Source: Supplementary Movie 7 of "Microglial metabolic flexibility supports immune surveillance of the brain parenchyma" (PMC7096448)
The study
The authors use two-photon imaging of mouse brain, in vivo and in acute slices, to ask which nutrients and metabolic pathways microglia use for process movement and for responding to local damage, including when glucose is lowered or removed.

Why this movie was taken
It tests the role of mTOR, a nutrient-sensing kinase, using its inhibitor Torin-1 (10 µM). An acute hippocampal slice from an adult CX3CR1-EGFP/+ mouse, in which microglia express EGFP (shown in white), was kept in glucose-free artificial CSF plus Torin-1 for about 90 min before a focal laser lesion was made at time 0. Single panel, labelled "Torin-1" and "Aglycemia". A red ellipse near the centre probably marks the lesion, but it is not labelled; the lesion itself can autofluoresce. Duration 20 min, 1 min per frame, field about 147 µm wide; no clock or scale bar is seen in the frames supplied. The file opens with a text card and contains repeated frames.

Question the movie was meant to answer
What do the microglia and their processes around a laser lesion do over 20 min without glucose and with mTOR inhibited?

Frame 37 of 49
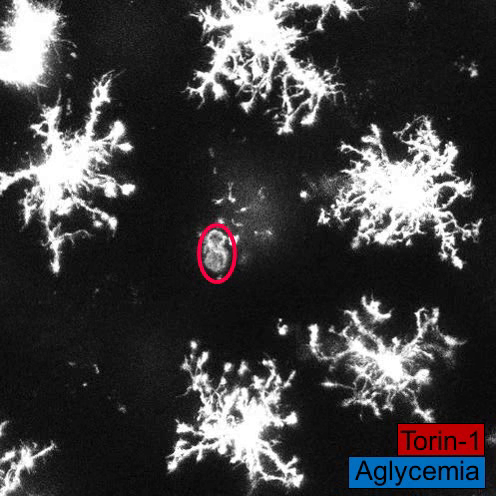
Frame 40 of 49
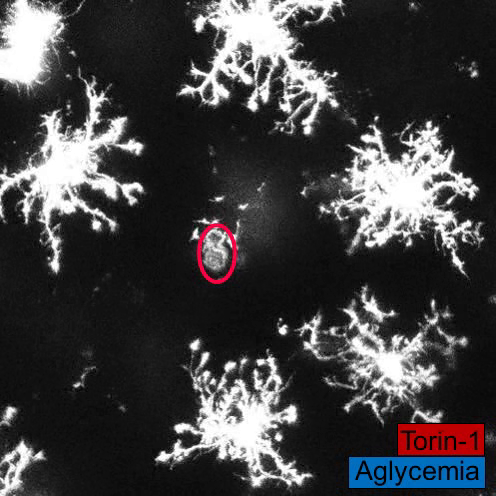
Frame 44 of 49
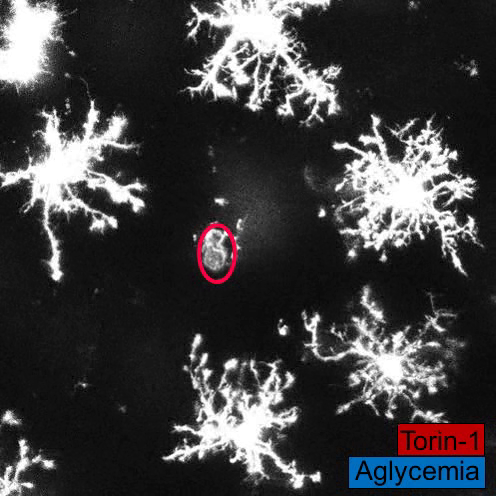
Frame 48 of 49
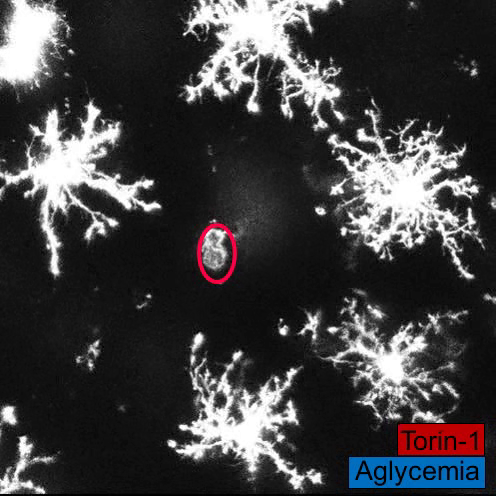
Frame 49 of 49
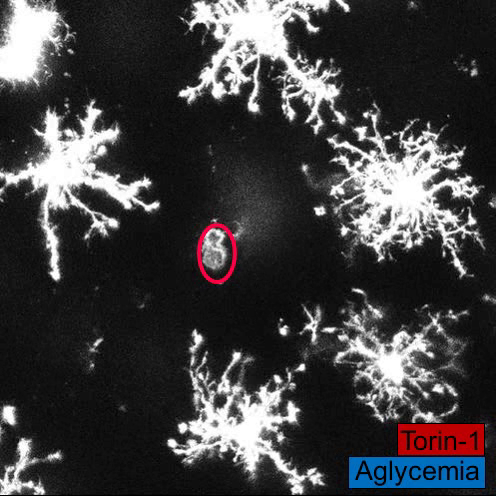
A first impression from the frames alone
A long whisker may be an anchored retraction fibre rather than a growing filopodium. Frames: a curved hair-thin thread persists for several minutes. Its far end shifts only a little while the thick branch beneath it shortens, so the thread is left spanning the vacated space and then fades. Earlier notes read it as a filopodium sent away from the damage. A stationary tip with a retreating base fits a membrane tether held by adhesion. Inference: microglia withdrawing a branch may leave adhesive tethers that mark the old territory or guide regrowth. This would also remove one argument for faulty steering.

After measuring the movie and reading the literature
Microglial whisker grows out, then gets left behind
In one brain immune cell, one hair-thin whisker grew outward by about 7.5 micrometres in two minutes and then kept a nearly still tip for about three minutes while the thick branch beneath it pulled back, so it began as a growing feeler; whether anything held its tip was not tested.

This concerns one thread on one cell. No test of adhesion is possible with these data, and an automatic search for similar threads failed its positive control, so how often this happens is unknown.

The left-hand microglial cell withdraws its upper branch, on the side away from the laser lesion. A curved hair-thin thread remains above the shrinking branch. It is real: it stands clearly above background, no image frame is repeated, and two static spots beside it show under 2 pixels of drift.

Was it a growing filopodium or an anchored leftover? It began as the first. In frame 38 there is only a stub. The tip then advances 4.2 and 3.3 um in two successive minutes, at every threshold tried, into pixels that were dark in the preceding frames. This meets the first reader's own refuter. At frame 41 the tip falls back 2.7 um. Over frames 41 to 44 it moves only about 0.7 um while the top of the thick shaft retreats about 4.7 um. In this phase the thread lengthens because its base leaves, as the reader proposed. Afterwards it fades to background while neighbouring spots keep their brightness. Whether the tip also slips back cannot be decided, because its position then depends on threshold.

The best account is a filopodium left behind by a withdrawing branch. What kept its tip still is untested. A sibling whisker on the same branch withdrew from its tip over frames 42 to 44, which mildly favours an anchor. The thread stays curved, and the still phase lasts only four frames and is lost at strict thresholds, which favours a simple pause. Images are projected stacks, so movement in depth remains possible.

The full sequence was shown in none of three other lesion movies. In the glucose control, branches facing away from the lesion thin and vanish, leaving three separate beads that stay put; these may be shed fragments or processes seen end-on. This resemblance hints that thin remnants do not require Torin-1, but it was not counted.

The paper reports branch retraction, lower motility and failed convergence. Its text, Figs 3, 7 and 9 and Supplementary Fig. 8 do not describe such threads. In cultured cells filopodia and retraction fibres are already called interconvertible, and filopodia outlast a retracting edge. What remains new is one example in brain tissue. The thread does not remove the argument for outward growth away from damage, since two minutes of it occurred; but such growth fits the all-direction surveillance known for microglia and needs no steering fault.

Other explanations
1) Pure retraction fibre that never grew (reader's claim): contradicted by f38-40 at all four thresholds. About 7%.
2) Ordinary filopodium, paused and then withdrawing or fading, its base simply uncovered as the shaft withdraws; no anchor. Fits the curvature, short pause and fading; the sibling's different behaviour is mild evidence against. Agrees with the two-phase sequence and is at least as likely as anchoring: about 50% as its mechanism.
3) Focus/z-projection: thread already present and entering the stack at f39. Against: stable static spots, stepwise tip advance. Depth movement cannot be excluded from projected stacks. About 10%.
4) Drift: at most about 1.7 px against 14-40 px changes. Excluded.
5) Display saturation alters apparent shaft top by a few px (non-monotonic values), not the overall direction.
6) Thread of another cell: continuous with this shaft in f39-44. Under 5%.

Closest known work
Nearest opened: PMC2910478. In cultured migrating cells it calls microspikes, filopodia and retraction fibres interconvertible, and describes projected filopodia that persist, even keep growing, while the edge retracts to their base. Same: filopodium outlasting the edge behind it. Differs: flat culture, not microglia in tissue. What is left as new: one example on a microglial branch in a brain slice.
PMC5783715 (opened): hippocampal-slice microglia extend and retract processes in all directions, and surveillance is separable from directed motility; no thread behaviour in the passages returned.
Abstracts only: PMC9023195 and PMC10397319, retraction fibres, migrasomes and integrins in migrating cells; PMC13572864, microglial migrasomes in retinal disease; PMC4167701, filopodial adhesions in fibroblasts.
From memory, unverified: Bernier et al. 2019, cAMP-regulated microglial filopodia with collapse of large processes; not returned by search.

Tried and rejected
Census of still-tip, lengthening threads across four movies: missed the known thread, so discarded; corrected re-run gave no output. Whole-frame phase correlation is dominated by the fixed overlay, so static spots were used. A 5-px shaft-width test was unstable, replaced by a 3-row test. The minimum-cost path in f42-43 jumps to the sibling near the base, so traced lengths (5.0, 9.0, 11.8, 11.3 um in f41-44) are approximate and include tapering shaft. Late-phase slipping was demoted after the threshold test. Drift, duplicated frames and general focus loss rejected as causes. Kymograph with faster imaging, membrane/F-actin reporters and integrin block cannot be done here.

